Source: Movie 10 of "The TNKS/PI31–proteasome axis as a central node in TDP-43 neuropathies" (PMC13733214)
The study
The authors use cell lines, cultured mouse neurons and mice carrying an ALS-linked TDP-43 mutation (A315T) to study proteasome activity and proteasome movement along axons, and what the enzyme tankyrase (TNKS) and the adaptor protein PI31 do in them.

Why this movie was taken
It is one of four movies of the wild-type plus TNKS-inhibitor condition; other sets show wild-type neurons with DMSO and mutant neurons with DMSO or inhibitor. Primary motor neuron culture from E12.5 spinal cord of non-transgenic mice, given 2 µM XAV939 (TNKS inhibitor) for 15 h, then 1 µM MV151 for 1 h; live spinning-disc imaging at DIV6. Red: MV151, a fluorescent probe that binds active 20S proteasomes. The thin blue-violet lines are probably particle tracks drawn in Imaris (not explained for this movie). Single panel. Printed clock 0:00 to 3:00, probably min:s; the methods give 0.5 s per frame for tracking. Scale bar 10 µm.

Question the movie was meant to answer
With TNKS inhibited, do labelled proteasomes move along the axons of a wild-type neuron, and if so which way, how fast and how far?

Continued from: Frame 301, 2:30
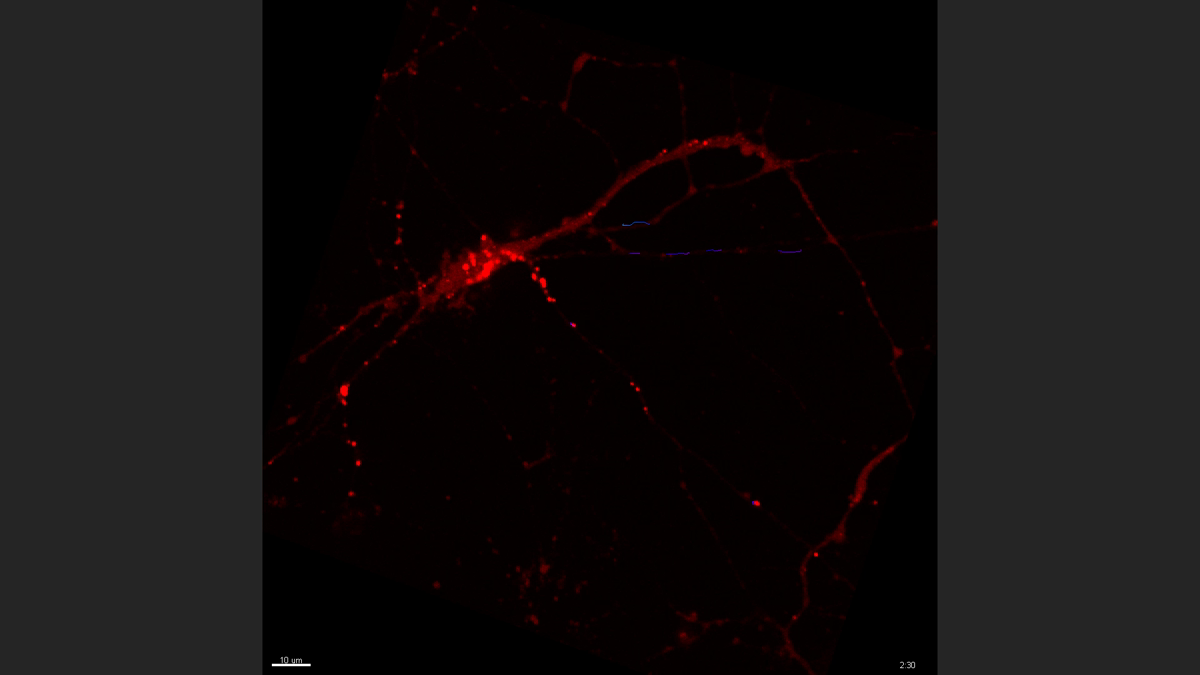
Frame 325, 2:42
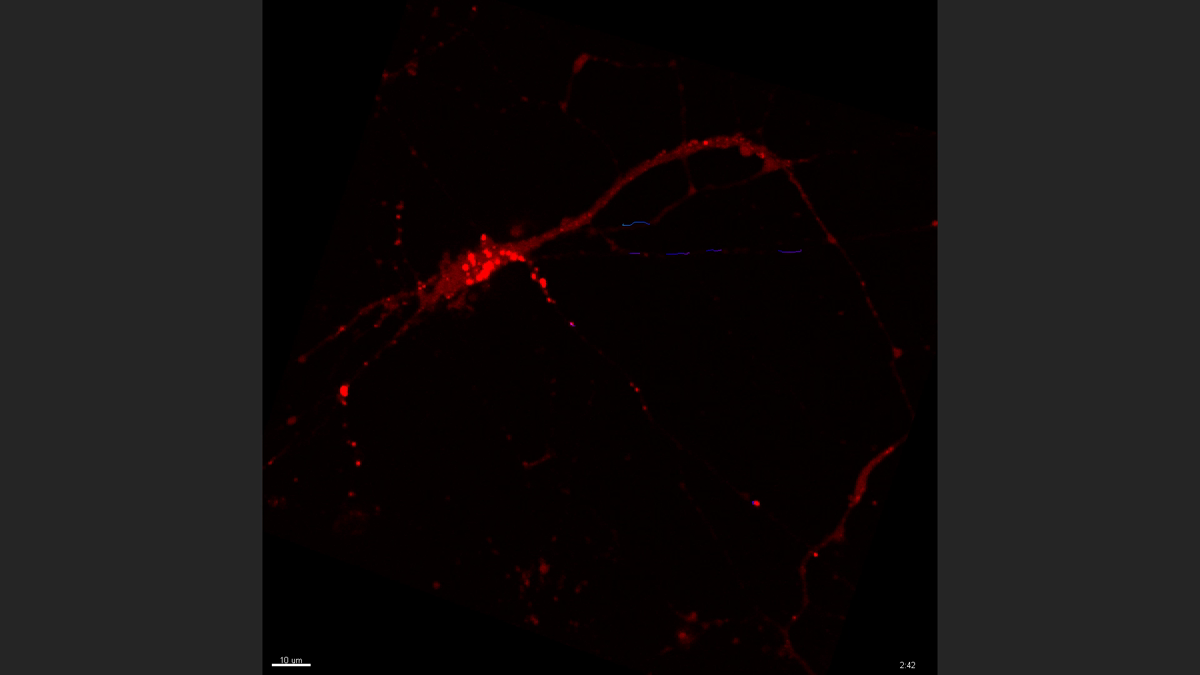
Inward transport persists on the straight neurite even as its signal fades. The trailing cluster meets the one ahead by about 2:34, and from there a single bright spot runs inward, covering 4 to 5 µm by 2:42 at up to about 0.5 µm/s. The two may be travelling together, or one may have been left behind and faded. The clusters resting in the proximal neurite dim without moving.

The tracked active proteasome cluster nearest the soma on the descending neurite holds its place until about 2:38, then by 2:42 has moved 0.5 to 0.7 µm inward, and the soma-far end of its short track is uncovered. It made a similar inward shift at 2:12 and returned by 2:18, so it is probably loosely tethered, with thermal motion or weak, competing motor pulls moving it within that slack. The beads nearer the soma and those farther out barely move, so the whole neurite is not sliding.

Soma clusters largely keep their arrangement; they look crisper while fine neurites dim, which fits a slight focus change better than proteasome redistribution or loss of activity.

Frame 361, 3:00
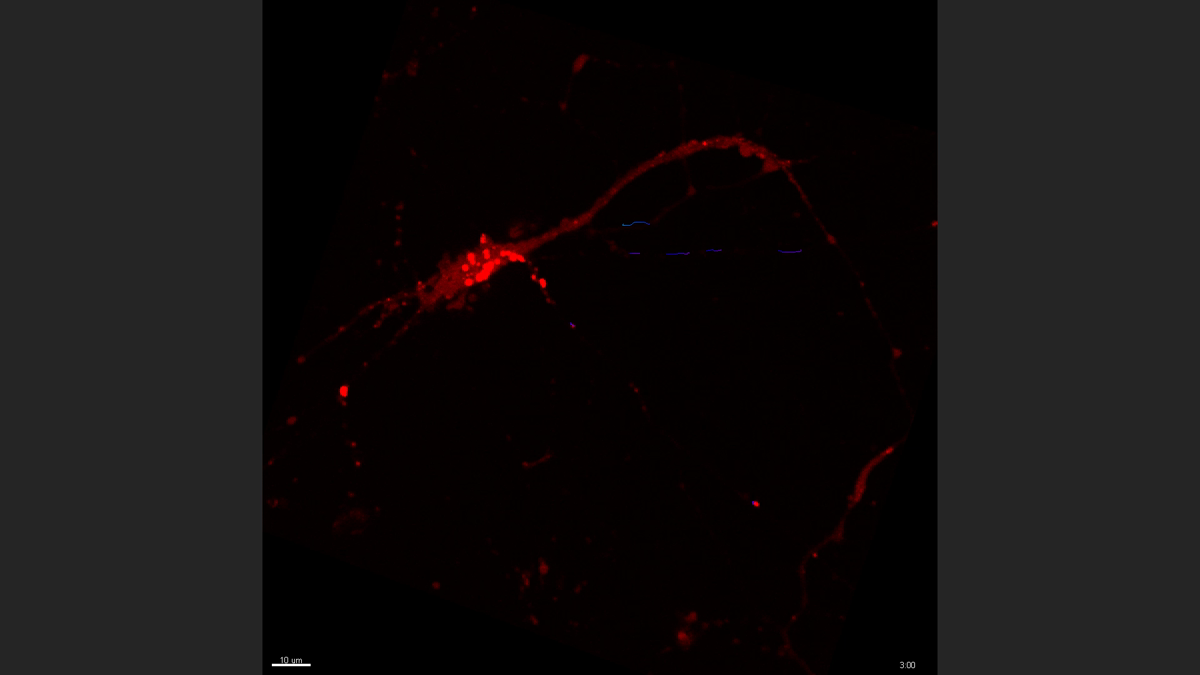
The tracked active proteasome cluster nearest the soma on the descending neurite drifts further inward, by about 0.7 µm until 2:48, then returns outward by about 1.4 µm by 3:00 to near where it was before 2:39. Going out and back over little more than a micrometre strengthens the case for a loosely tethered cluster; competing weak motor pulls or thermal motion could both produce it. The beads nearer the soma keep their order and spacing.

On the straight neurite, the last visible runner gains 1 to 2 µm more by about 2:47 before it is lost. In the thick process a faint cluster seems to run several micrometres away from the soma from about 2:47 to 2:56, but it is hard to separate from the bright background. Thin neurites and their puncta fade while the soma's bright clusters stay in place. Focus drift is the likeliest reason, with some bleaching possible, so this is not evidence that proteasomes left or lost activity.

Over three minutes, clusters on the straight neurite travelled steadily inward, some by more than 20 µm with pauses, while those in the soma and most beads on the descending neurite stayed confined and a few clusters moved outward. Inward transport therefore persists with tankyrase inhibited; whether inhibition changes it requires measurement against the DMSO movies.

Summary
Neurons move protein-degrading machinery through long neurites on motors. In other work, PI31 is proposed to link proteasomes to motors for axonal transport (PMC10319324), and tankyrase modifies PI31. Here, with tankyrase inhibited, MV151-labelled clusters began both in the soma and tens of micrometres out (0:00). Along the straight neurite, at least five clusters travelled toward the soma for much of the movie, each with its own runs and pauses. The leading one covered about 24 µm and joined the soma's puncta by about 2:12; a second moved a similar distance and a third about 33 µm before resting near the base by 2:24. Others followed, still running at 2:42. A cluster on the branch above ran about 17 µm inward from 0:24 to 1:01. Such independent, directed movement probably reflects dynein if this is an axon. Outward movement was rarer: on the descending neurite a faint cluster went about 11 µm away from the soma (1:18 to 1:52), then came partly back (2:02 to 2:07), and on a neurite at the soma's other end one crept about 7 µm outward. Most other clusters stayed confined: one bead jumped inward at 1:18 to 1:24 and stalled, and a tracked bead rocked by up to 1.4 µm. Fading neurites late in the movie most likely left focus.

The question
Answered for this culture: labelled proteasome clusters do move with tankyrase inhibited. Most clear runs go toward the soma, usually at 0.4 to 0.6 µm/s and briefly near 0.7, with net speeds of 0.2 to 0.3 µm/s over a minute or more including pauses. The best-followed clusters travelled 20 to 33 µm. The movie shows this best from 0:00 to 2:30; after that focus loss hides more and more of the thin neurites. Outward runs also occur, at about 0.6 µm/s in one case and 0.1 µm/s in another. No axon marker confirms neurite identity. A wild-type DMSO movie from the study also contains moving clusters, so movement alone is not the inhibitor's effect, and any change needs measured comparison across movies.

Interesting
First, traffic differed sharply between neurites of one cell: nearly all mobile clusters on the straight neurite went inward, while the descending one held mostly stalled beads and an outward runner. The inward clusters might be returning cargo, perhaps inside autophagosomes or lysosomes; because MV151 binds covalently, its signal could outlast activity. This is speculative. Imaging LC3, LAMP1 and a tagged proteasome subunit together, with an axon marker, would test it.

Second, on the descending neurite one cluster went inward and a fainter one outward from the same spot at about 1:18, and the outward one later turned back. This could mean cargo that engages both kinesin and dynein, or a cluster that split. I am fairly sure of the paths, though the faint cluster overlapped the tracked bead as it passed. Higher-resolution imaging, before and after inhibition of either motor, would help.

Third, the bead that jumped inward stayed beside its neighbour from 1:24 onward, and a tracked bead moved in and out within about 1.4 µm (2:12 to 2:18 and 2:39 to 3:00). These could be local capture sites or loose tethers. I am confident of the stall, less so of the rocking because focus was drifting. Markers for mitochondria, lysosomes and ubiquitin, with focus-locked tracking, could separate the causes.

